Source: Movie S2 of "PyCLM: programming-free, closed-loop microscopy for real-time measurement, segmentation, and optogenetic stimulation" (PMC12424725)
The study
The authors build software that combines live imaging, cell segmentation and patterned light delivery. They use it to apply moving light patterns to human MCF10A epithelial cell layers expressing OptoEGFR, an EGF receptor that is clustered and activated by 450 nm blue light.

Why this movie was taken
It is one of a set testing light waves of different speeds. Left: nuclei labelled with an infrared-fluorescent Hoechst dye (grey). Right: the same image with the illuminated regions overlaid in cyan; the cyan is a drawn pattern, not a cell signal. The horizontal bars are 20 µm wide, spaced every 100 µm, and travel at 12 µm/h. Cells were kept in low-growth-factor medium without added EGF. Blue light was given once per minute and images taken every 5 min with a 20X objective. The clock shows hh:mm after stimulation, from 00:00 to 13:20. Scale bar 100 µm.

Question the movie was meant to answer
How do the cells in the layer behave while bars of receptor-activating light sweep across them at this speed, and is there any overall movement of the tissue?

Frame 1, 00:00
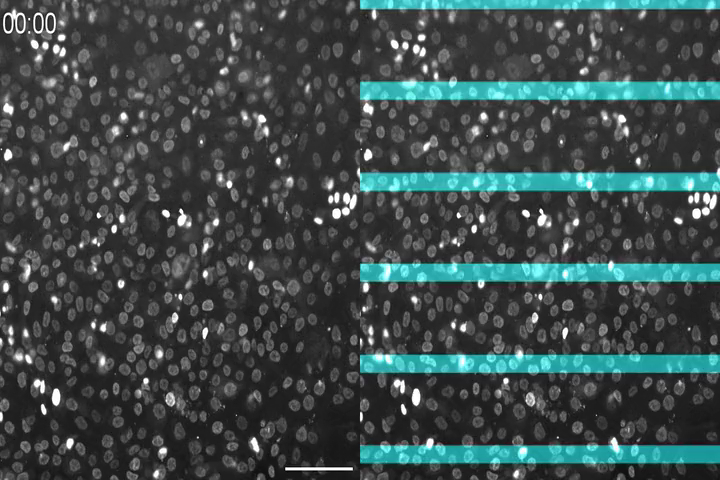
This is a confluent sheet of MCF10A mammary epithelial cells. In such sheets, neighbours are coupled by cadherin junctions, grip the substrate through integrins and pull on one another through actomyosin. Active EGFR feeds Ras–Erk and PI3K signalling, which drive protrusion, contractility and survival. In other work on wounded epithelia, Erk activity spreads as waves from cell to cell, and cells tend to migrate against the wave direction. Here OptoEGFR lets light replace the ligand: blue light clusters and activates the receptor, while little growth factor and no added EGF should keep signalling low elsewhere. The experiment asks whether an imposed travelling wave can steer the tissue. Each bar spans only one or two nuclei, so a stationary cell would be lit for under two hours per pass.

At time zero the layer is probably near its unstimulated baseline. Oval nuclei fill the field with no wound edge and no obvious shared orientation, and their density looks similar inside and between the bars. Scattered compact, intensely Hoechst-labelled nuclei, some out of focus, probably belong to dying or extruded cells on top of the sheet, though uneven dye uptake is possible. Receptor activity, Erk and cell borders are unlabelled, so the response must be read from nuclear movement.

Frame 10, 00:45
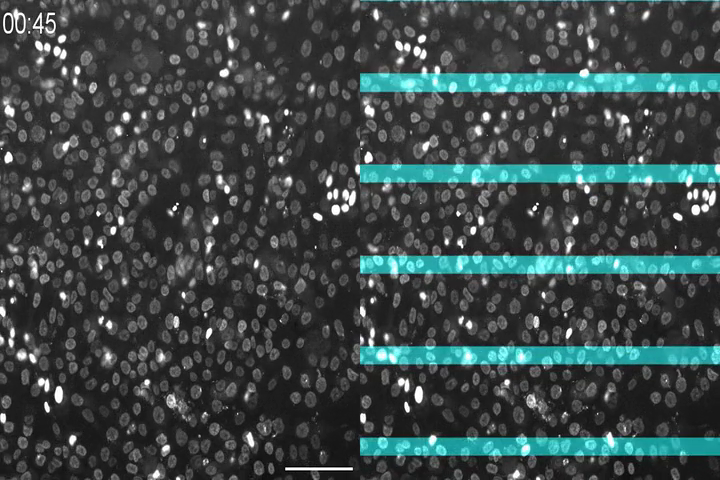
The sheet stays intact and its cells shuffle locally, with no direction shared by the whole layer yet. Over 45 minutes the bars have advanced about 9 µm, less than half their own width, so the light has largely stayed on the same cells while recruiting those just ahead and releasing those behind. Receptor clustering and Erk activation typically take minutes, so lit cells are probably already signalling, but turning that signal into protrusion, force and net displacement takes longer. The median nucleus has gained only about 1 µm in the wave's direction. The rear rows already creep with the wave, while the front rows slip slightly back during the first half hour and then stop. By 00:30 to 00:45 the layer as a whole begins to lean with the wave, though this is too short to call a flow.

The clearest change is among the loose cells: in an unlit gap, two compact, Hoechst-bright bodies blur and fade between 00:30 and 00:45, leaving a few small fragments. This fits late apoptosis or detachment of extruded cells, supporting the earlier reading, although one case cannot link death to lack of light.

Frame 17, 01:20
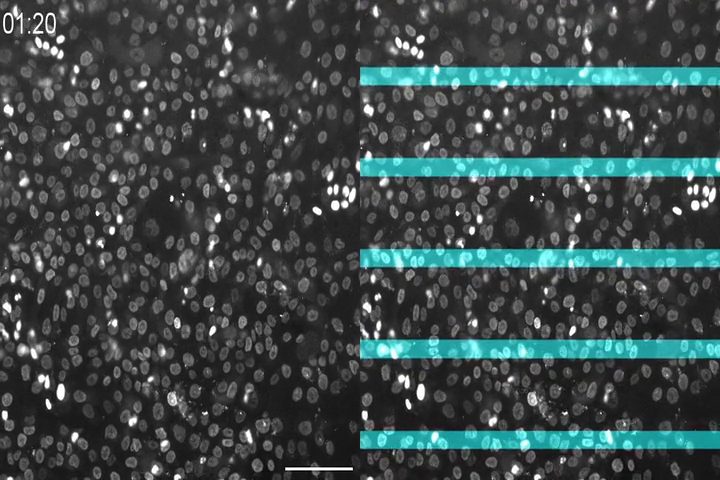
The sheet has begun to move with the wave. The bars advance about 7 µm, under one nuclear diameter, and have now moved about 16 µm in total. Over the same 35 minutes the median nucleus moves about 3 µm the same way and more than four in five move forward, in the front, middle and rear rows alike. The displacement is smaller than a nucleus and mixed with individual jostling, so it is easy to miss cell by cell. Nuclei in the bars gain slightly more than those in the dark, about 4 against 3 µm. About an hour is a plausible time for EGFR signalling to become protrusion and traction, with junctions passing the pull to dark neighbours, but forces are not imaged and the sheet may have been drifting for other reasons.

Around the fragments of the earlier dying group, the nucleus-poor patch stays open, but a large, faint nucleus sits within it, so it is probably covered by a broad, flat cell rather than being a hole. The fragments drift and separate, as loose debris would, while a few compact bright nuclei elsewhere dim or blur, perhaps extruded cells lifting out of focus.

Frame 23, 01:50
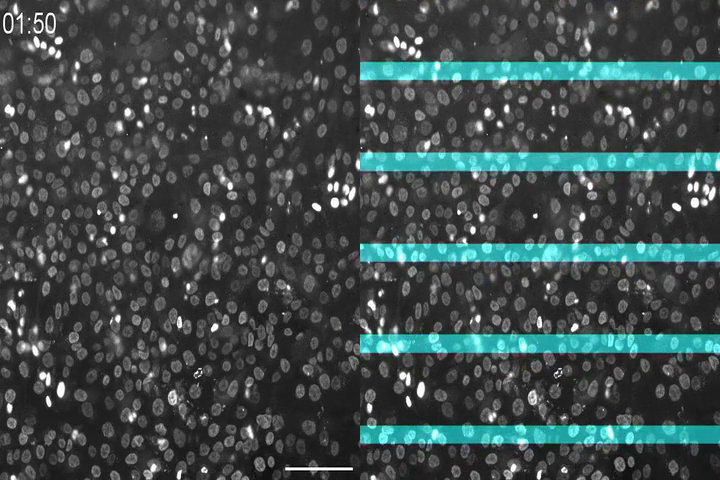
The sheet keeps moving with the wave while renewing itself cell by cell. The bars move about 6 µm, to roughly 22 µm in total, so each strip first lit has lost essentially all its light. The median nucleus advances about 3 µm in the same half hour, nearly half the bar speed, and almost nine in ten go forward. Lit nuclei gain a little more than dark ones, about 3.3 against 2.3 µm. The released cells do not recoil but carry on forward, as expected if neighbours stay coupled through their junctions.

One cell divides in an unlit gap ahead of an approaching bar. Its Hoechst-labelled chromatin goes from a coarse, mottled nucleus at 01:20 to a compact, plate-like mass by about 01:30, then appears as two separating masses by 01:40 to 01:50, which fits chromosome condensation, alignment and anaphase. No bar has reached this cell during the movie. EGFR signalling mainly promotes entry into the cycle in G1, hours before mitosis, so this cell was probably committed before stimulation, and the division says nothing about the light.

In the sparse patch, the apoptotic-looking fragments keep drifting and only one bright piece remains, while the broad, faint nucleus stays within it, supporting continued cover by a flat cell.

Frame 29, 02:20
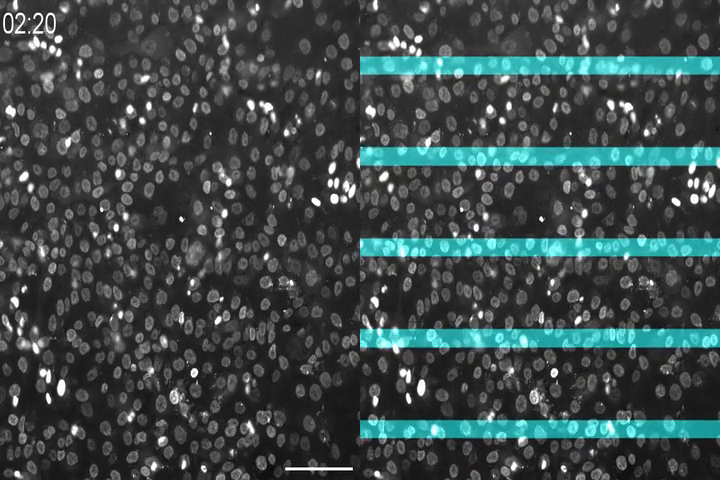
The sheet now flows with the wave at about half its speed. While the bars advance about 6 µm, the median nucleus moves about 3 µm the same way in 30 minutes, close to 6.5 µm/h, and nearly nine in ten go forward in front, middle and rear rows. Lit and dark nuclei move almost equally here, so cells in the dark are not left behind. This fits activated cells pulling their neighbours through cadherin junctions, although force is not measured. Many nuclei also slip a little sideways, which the wave would not explain.

The clearest single-cell change is behind one bar and well ahead of the next. The cell's Hoechst signal contracts from an irregular, broken bright outline at 01:50 to a small, rounded, intense ring by about 02:10, and it stays compact through 02:20. Condensation at the nuclear rim suggests apoptosis, although mitotic rounding is possible. Low growth factor could favour death, but one cell cannot show that lost EGFR signalling caused it. Another cell, between the first two full bars and not yet lit, forms a metaphase plate by 02:10 that splits by 02:20.

In the sparse patch, the bright fragment still drifts while the broad nucleus remains, so the flat cell is still in place.

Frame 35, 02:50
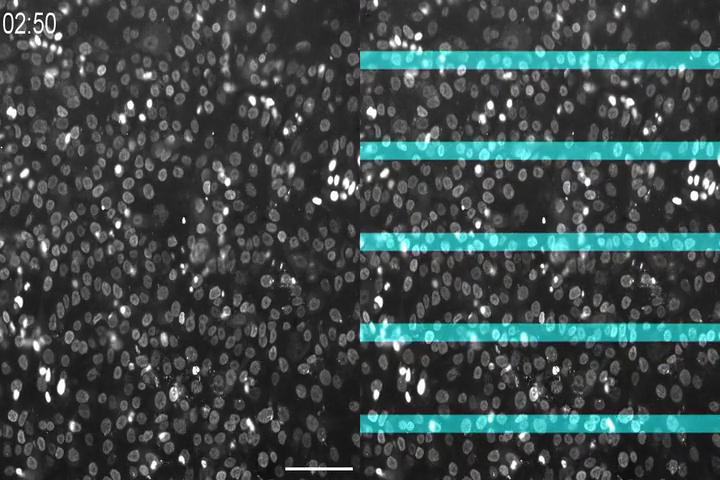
The sheet keeps flowing with the wave while its cells turn over. The bars advance about 6 µm and the median nucleus about 3 µm, with nearly nine in ten going forward, so the half-speed movement has now lasted more than an hour. Lit and dark cells still move together, which keeps junction-shared traction the likely explanation.

Just behind the middle bar, one cell goes through mitosis: its Hoechst-labelled chromatin becomes coarsely mottled by 02:30, gathers into a compact plate by about 02:45, and appears as two narrow masses at 02:50, consistent with anaphase. A second cell behind the same bar forms a bar-like plate at 02:30 to 02:35, and by 02:45 this has split into two masses, one of them inside the bar's trailing edge. The passing bar probably lit both cells earlier, but cells so close to mitosis had likely already passed the EGFR-sensitive G1 decision.

The cell that condensed into a ring between the two trailing bars has now shrunk and broken into unequal bright pieces, which favours apoptosis over mitotic rounding.

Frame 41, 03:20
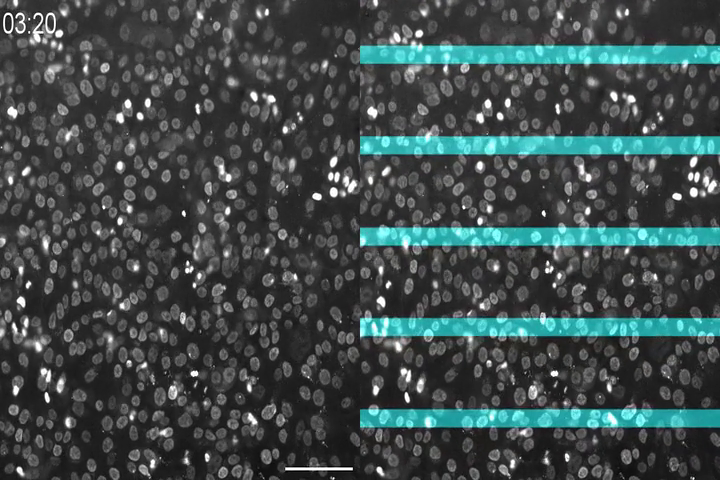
The sheet still moves with the wave, a little more slowly, as cells die and divide. The bars have advanced another 6 µm, about 40 µm in all, and the median nucleus about 2.3 µm, with four in five going forward. Nuclei in the bars gain more than those in the dark, roughly 3 against 2 µm, as expected if the light raises traction locally and junctions share part of it. The bars have swept about 60% of fixed positions, but because cells travel with them, only about half the cells have been lit.

Beside the apoptotic pieces between the two trailing bars, a mottled nucleus contracts after 02:50, forms a narrow chromatin bar by 03:05 to 03:10, and separates into two masses at 03:15 to 03:20, so this is a mitosis reaching anaphase. This cell had little or no illumination, so the light probably did not trigger it.

The apoptotic pieces have rounded into a tight pair. In the next gap ahead, a pair of bright bodies becomes a tight cluster of unequal lobes, probably apoptotic fragmentation. Death therefore continues in unlit gaps, but the earlier Hoechst-bright cells show that it began before these bars could have caused it.

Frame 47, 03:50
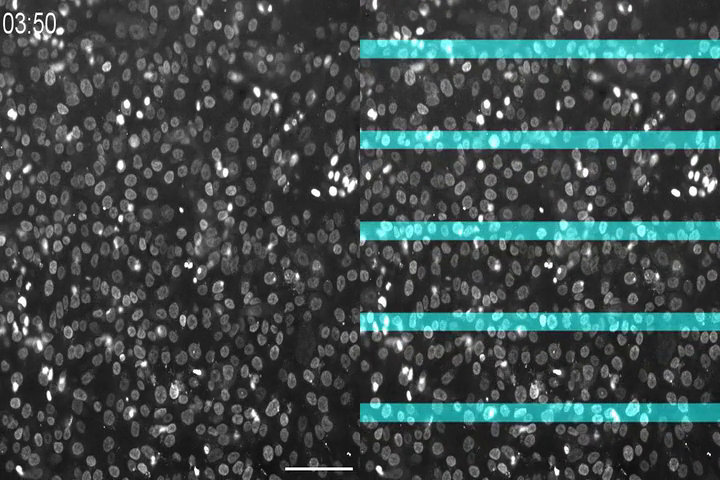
The sheet continues to creep with the wave while renewing cell by cell. The bars moved about another 6 µm and the median nucleus about 2 µm, with roughly three in four going forward. Nuclei under the light gain clearly more than dark ones, about 3 against 2 µm, so activated cells seem to lead locally while coupled neighbours follow. The bright cells at the right hardly advance. They are probably loosely attached dead cells, and their lag shows that the layer moves relative to its surroundings rather than with a drifting stage.

In the unlit gap between the third and fourth bars, one cell divides: its Hoechst-labelled chromatin goes from a small ring at about 03:25 to an irregular clump, then a flat plate by 03:40 to 03:45, and appears as two parallel masses at 03:50, fitting anaphase. Like the other early divisions, it occurred in a cell that had probably not been lit.

The lobed nucleus in the same gap settles into a tight bright cluster, and the earlier apoptotic pair stays compact, as expected of late, condensed chromatin. Neither has been cleared, so removal of dead cells is slower than their fragmentation.

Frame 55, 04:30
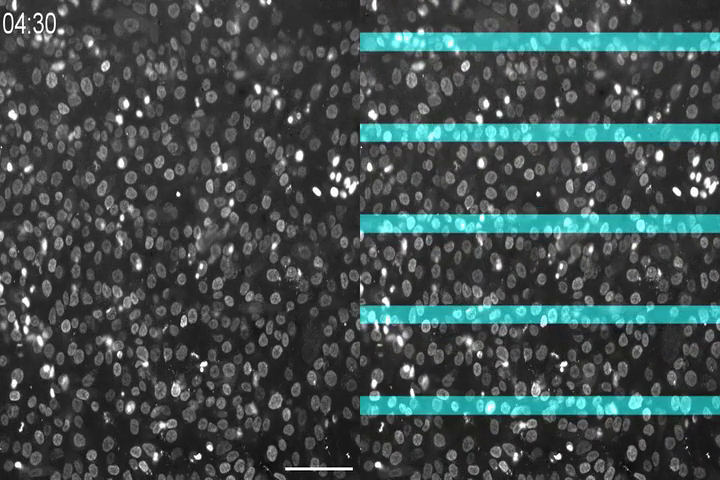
The bars slide over the sheet faster than it can follow, but the sheet is still creeping after them. They advanced about 8 µm while the median nucleus gained about 2 µm, close to 3 µm/h, the slowest pace since the first hour. Lit nuclei move about 3 µm and dark ones about 2. Roughly three-quarters of fixed positions have been lit, but under 60% of the cells, which are moving away from the next bar. A bright nucleus inside the fourth bar stayed in place and now sits at its trailing edge, so individual cells can resist the flow.

Dead-cell clearance has begun. The lobed apoptotic cluster between the third and fourth bars breaks into small pieces by about 04:05 and has faded by 04:30, through dispersal, detachment or uptake by neighbours. Between the two trailing bars, a living neighbour of the older apoptotic pair enters mitosis: its nucleus becomes mottled by 04:15, clumps at 04:20, and forms a narrow plate at 04:25 to 04:30.

Between the second and third bars, beside the loose cells, a nucleus becomes compact and intensely Hoechst-bright by 04:10 and stays so, probably from early apoptosis or extrusion. Turnover therefore continues without a clear link to the light.

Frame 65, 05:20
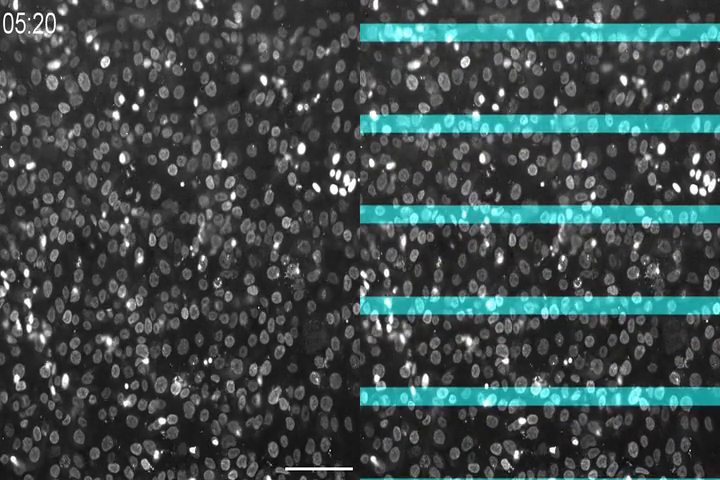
The sheet picks up pace again with the wave, to about 5 µm/h. While the bars advance about 10 µm, the median nucleus moves about 4 µm and nearly nine in ten go forward. Lit and dark nuclei move almost equally, which fits activated cells pulling neighbours through cadherin junctions, although traction is not measured. About 84% of fixed positions have been lit, but only about two-thirds of the cells. Nuclei do not visibly pile up in the bars, though they are slightly denser around each bar's trailing half.

The plate beside the older apoptotic pair splits at about 04:35 and two small daughter nuclei re-form by 04:55. Just ahead of the third bar, another nucleus becomes a condensed clump by 04:50, a short plate by 05:00, and two separating masses by 05:10 to 05:20. A neighbour slightly farther ahead holds a plate from 05:00, so two adjacent cells are dividing almost together.

Between the two trailing bars, the large apoptotic clump is reduced to two small, rounded pieces by 04:55, showing further breakdown or clearance. Between the third and fourth bars, a speckled body spreads, probably a disintegrating cell, and a smooth nucleus turns into a bright, broken chromatin ring within five minutes, either mitosis or early apoptosis.

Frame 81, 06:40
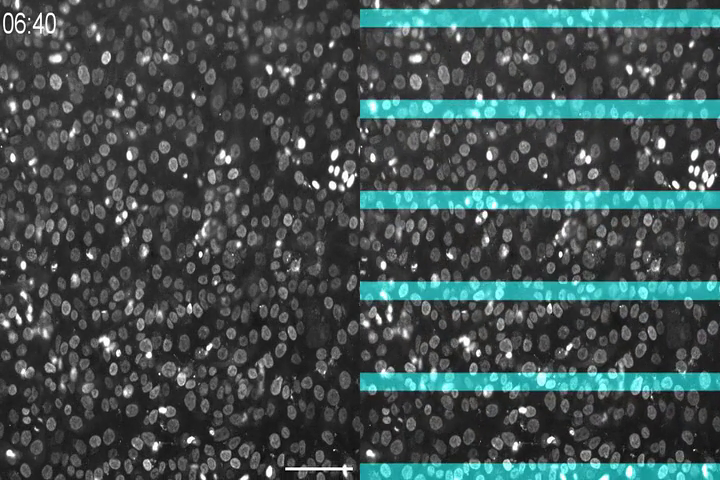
The sheet keeps flowing with the wave at a steady 5 µm/h. Over 80 minutes the bars advance about 16 µm and the median nucleus about 7 µm, with more than nine in ten going forward. Nuclei in the bars gain about 9 µm against 7 µm in the dark, and the trailing rows move most. Cells activated at each bar probably pull dark neighbours along through their junctions, and the bars overtake them, so each cell is lit for longer than a stationary one but still transiently. A bright dead-cell clump near the last two full bars is carried about 10 µm. This direction differs from wounded epithelia, where EGFR–Ras–Erk activation spreads from front to rear of the migrating sheet [PMC12377714]. All fixed positions have been lit about once, but only about three-quarters of the cells.

The broken chromatin ring between the third and fourth bars gathers into a plate and separates into two masses by 05:30, so it was a prometaphase. At the leading edge of the fourth bar, a mottled nucleus becomes a short, bright chromatin mass by 05:45 that is gone by 06:00, probably another mitosis. Elsewhere in this gap, a nucleus turns compact and bright by 06:15 and stays so, favouring apoptosis.

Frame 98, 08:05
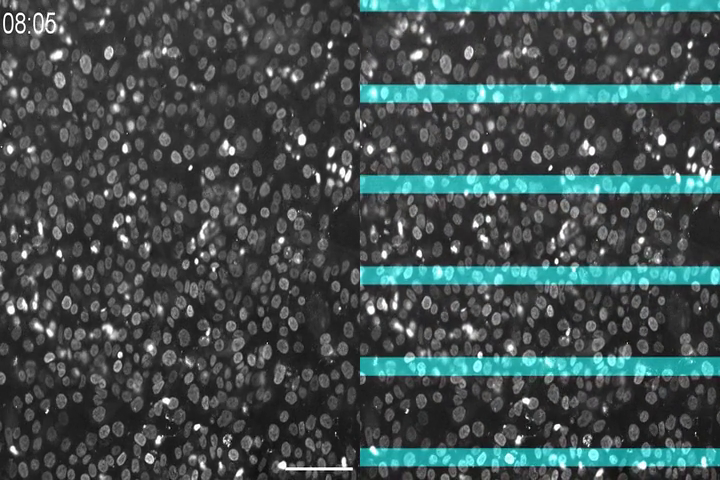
The sheet keeps flowing with the wave while a run of cells divides. Over 85 minutes the bars advance about 17 µm and the median nucleus about 8 µm. Nuclei in the bars gain about 10 µm against 7 µm in the dark, and the rear rows move fastest. Activated cells probably pull on dark neighbours through junctions, and moving with the light lengthens each cell's exposure, which could reinforce the bias. The bars still outrun the cells, with only slightly more nuclei around them than between them. The dead-cell clump near the last two full bars is carried about 11 µm without obvious shrinkage, probably riding on living cells, whereas the bright loose cells at the right edge lag.

At least six cells go through mitosis between 06:55 and 08:05, in the front, middle and rear of the layer. Each passes within about 15 minutes from a mottled nucleus to a narrow chromatin plate, and most then visibly part into two masses. Their spread across lit and dark zones gives no sign that a passing bar synchronizes them.

On the right, the nucleus-poor patch between the third and fourth bars is occupied by a very broad, faint, speckled body, probably the nucleus of a large, flat cell rather than a gap.

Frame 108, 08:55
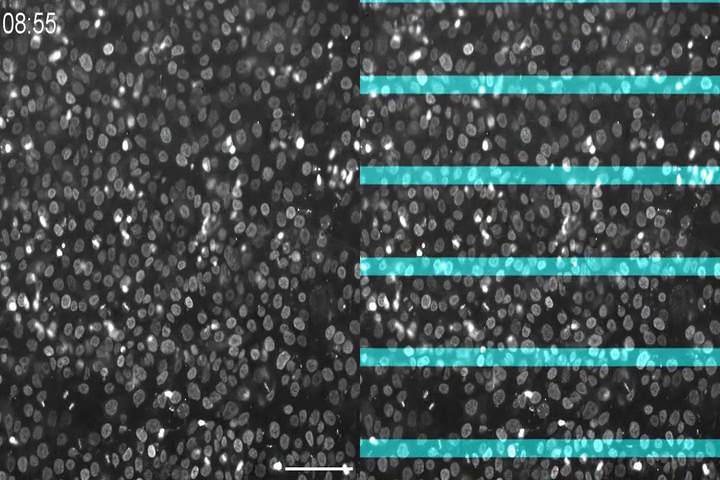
The sheet keeps drifting with the wave while several cells divide. The bars advance about 10 µm and the median nucleus about 4.5 µm, slightly more in the light than in the dark. The bright, probably loose dead bodies on the right slip 1 to 3 µm backward, so stage drift cannot explain the forward movement; junction-coupled traction remains plausible.

Between the two trailing bars, a mottled nucleus at 08:30 becomes a clump by 08:40 and a narrow metaphase plate by 08:45. Its chromatin has parted into two masses by 08:50 and these move apart by 08:55, so alignment and anaphase follow within minutes. Thin bright pieces nearby persist unchanged beside interphase nuclei and are probably debris. In the next gap ahead, one cell forms a plate at 08:40 and a neighbour does so by 08:50. Allowing for their drift, the cell in the trailing gap had probably been lit only briefly near the start, if at all, and the pair ahead nearly four hours ago. That argues against a common light trigger. Chance clustering is enough to explain the group, though light could still shift the timing of some cells.

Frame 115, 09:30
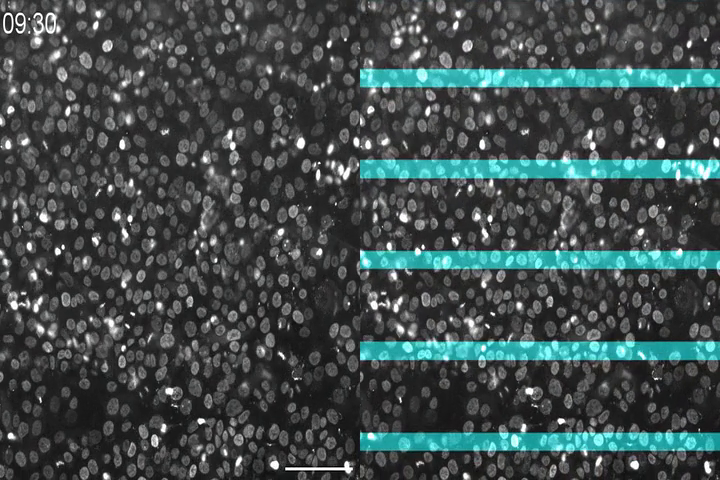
The sheet keeps creeping with the wave while cells go on entering mitosis, in the dark and in the light. The bars advance about 7 µm and the median nucleus about 3.5 µm, with lit nuclei gaining about 1 µm more than dark ones. Nuclei crowd only slightly, being roughly a tenth denser around the bars than the average.

In the dark gap between the first and second full bars, one nucleus becomes mottled by 09:20, collapses to an irregular clump at 09:25, and forms a short plate by 09:30, as spindle microtubules gather its chromosomes. Just ahead of the fourth bar, a plate divides at about 09:05 and an adjacent cell forms its own plate by 09:15, which parts into two masses at 09:30. Inside the fourth bar, a further nucleus condenses by 09:20 and holds a plate at 09:25 to 09:30.

Mitosis is therefore not confined to the rear gaps or to darkness. If the cell in the front gap drifted with the sheet, it was last lit near the start of the movie, about nine hours ago, while the one in the fourth bar is lit now. Divisions at such different light histories fit chance better than triggering by each bar.

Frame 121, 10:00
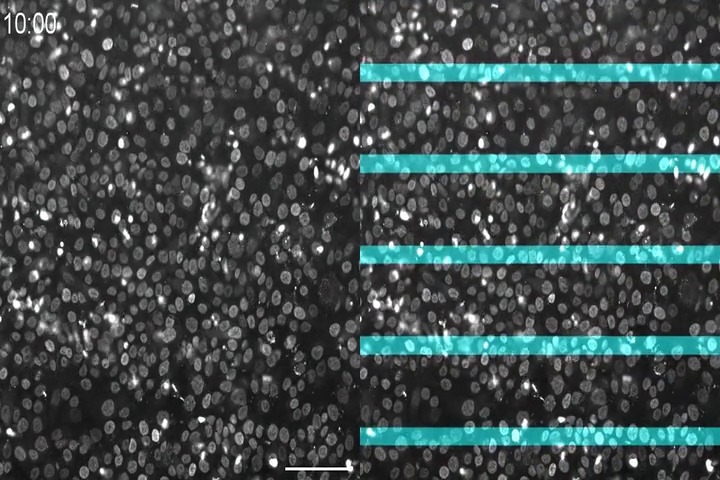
The sheet keeps creeping with the wave while mitoses that began earlier move forward. The bars advance about 6 µm and the median nucleus about 2.5 µm, slightly more in the light, with only faint crowding around the bars. Several nuclei also slip slightly sideways together, which the wave does not explain.

The cell between the first two full bars completes division: its plate is present at 09:35, two faint masses replace it at 09:40, and two small nuclei stand in its place by 10:00. The plate inside the fourth bar also parts, at about 09:40, so anaphase proceeds in lit and dark cells alike. In the dark gap between the two trailing bars, beside a bright body, one nucleus resolves into a beaded chromatin ring at 09:35, and a narrow bright bar replaces it by about 09:40 and persists at 10:00. This fits prometaphase giving way to an edge-on metaphase plate, with spindle microtubules aligning the chromosomes.

Between the second and third bars, a diffuse Hoechst structure sharpens into bright, elongated loops. A dying or extruded cell taking up more dye is possible, but a focus change could contribute.

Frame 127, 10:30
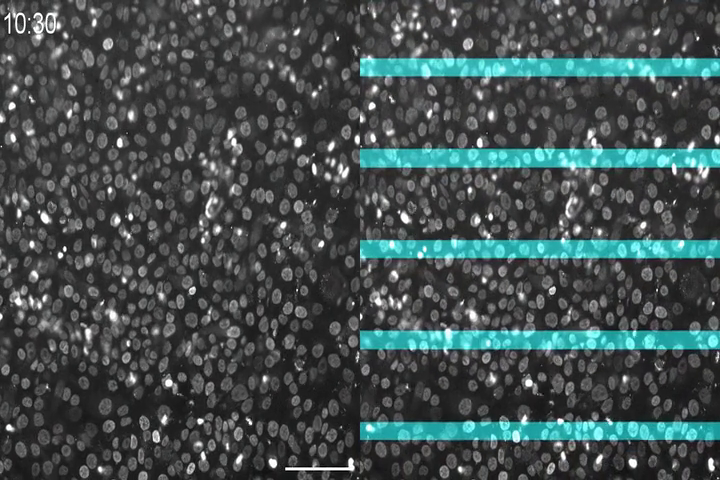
The sheet keeps creeping with the wave at about the same slow pace, so junction-coupled traction remains the likely explanation. The bars advance about 6 µm and the median nucleus about 2 µm. Nearly four in five still go forward, lit and dark alike, and they crowd only slightly around the light, so the wave continues to pass through the cells rather than carry them.

In the dark gap between the two trailing bars, the metaphase plate parts into two short masses at about 10:05. These move apart and round into two small nuclei by about 10:20 to 10:30, fitting anaphase and chromatin decondensation. A second cell close behind it follows: mottled at 10:05, clumped at 10:10, and aligned in a narrow plate at 10:15 to 10:20, which has lost that form by 10:30.

The looped Hoechst structure between the second and third bars stays distinct for the whole half hour, favouring a dying or extruded cell over a brief focus change. In the nucleus-poor patch between the third and fourth bars, the broad, faintly speckled body remains, supporting cover by a large, flat cell rather than a gap.

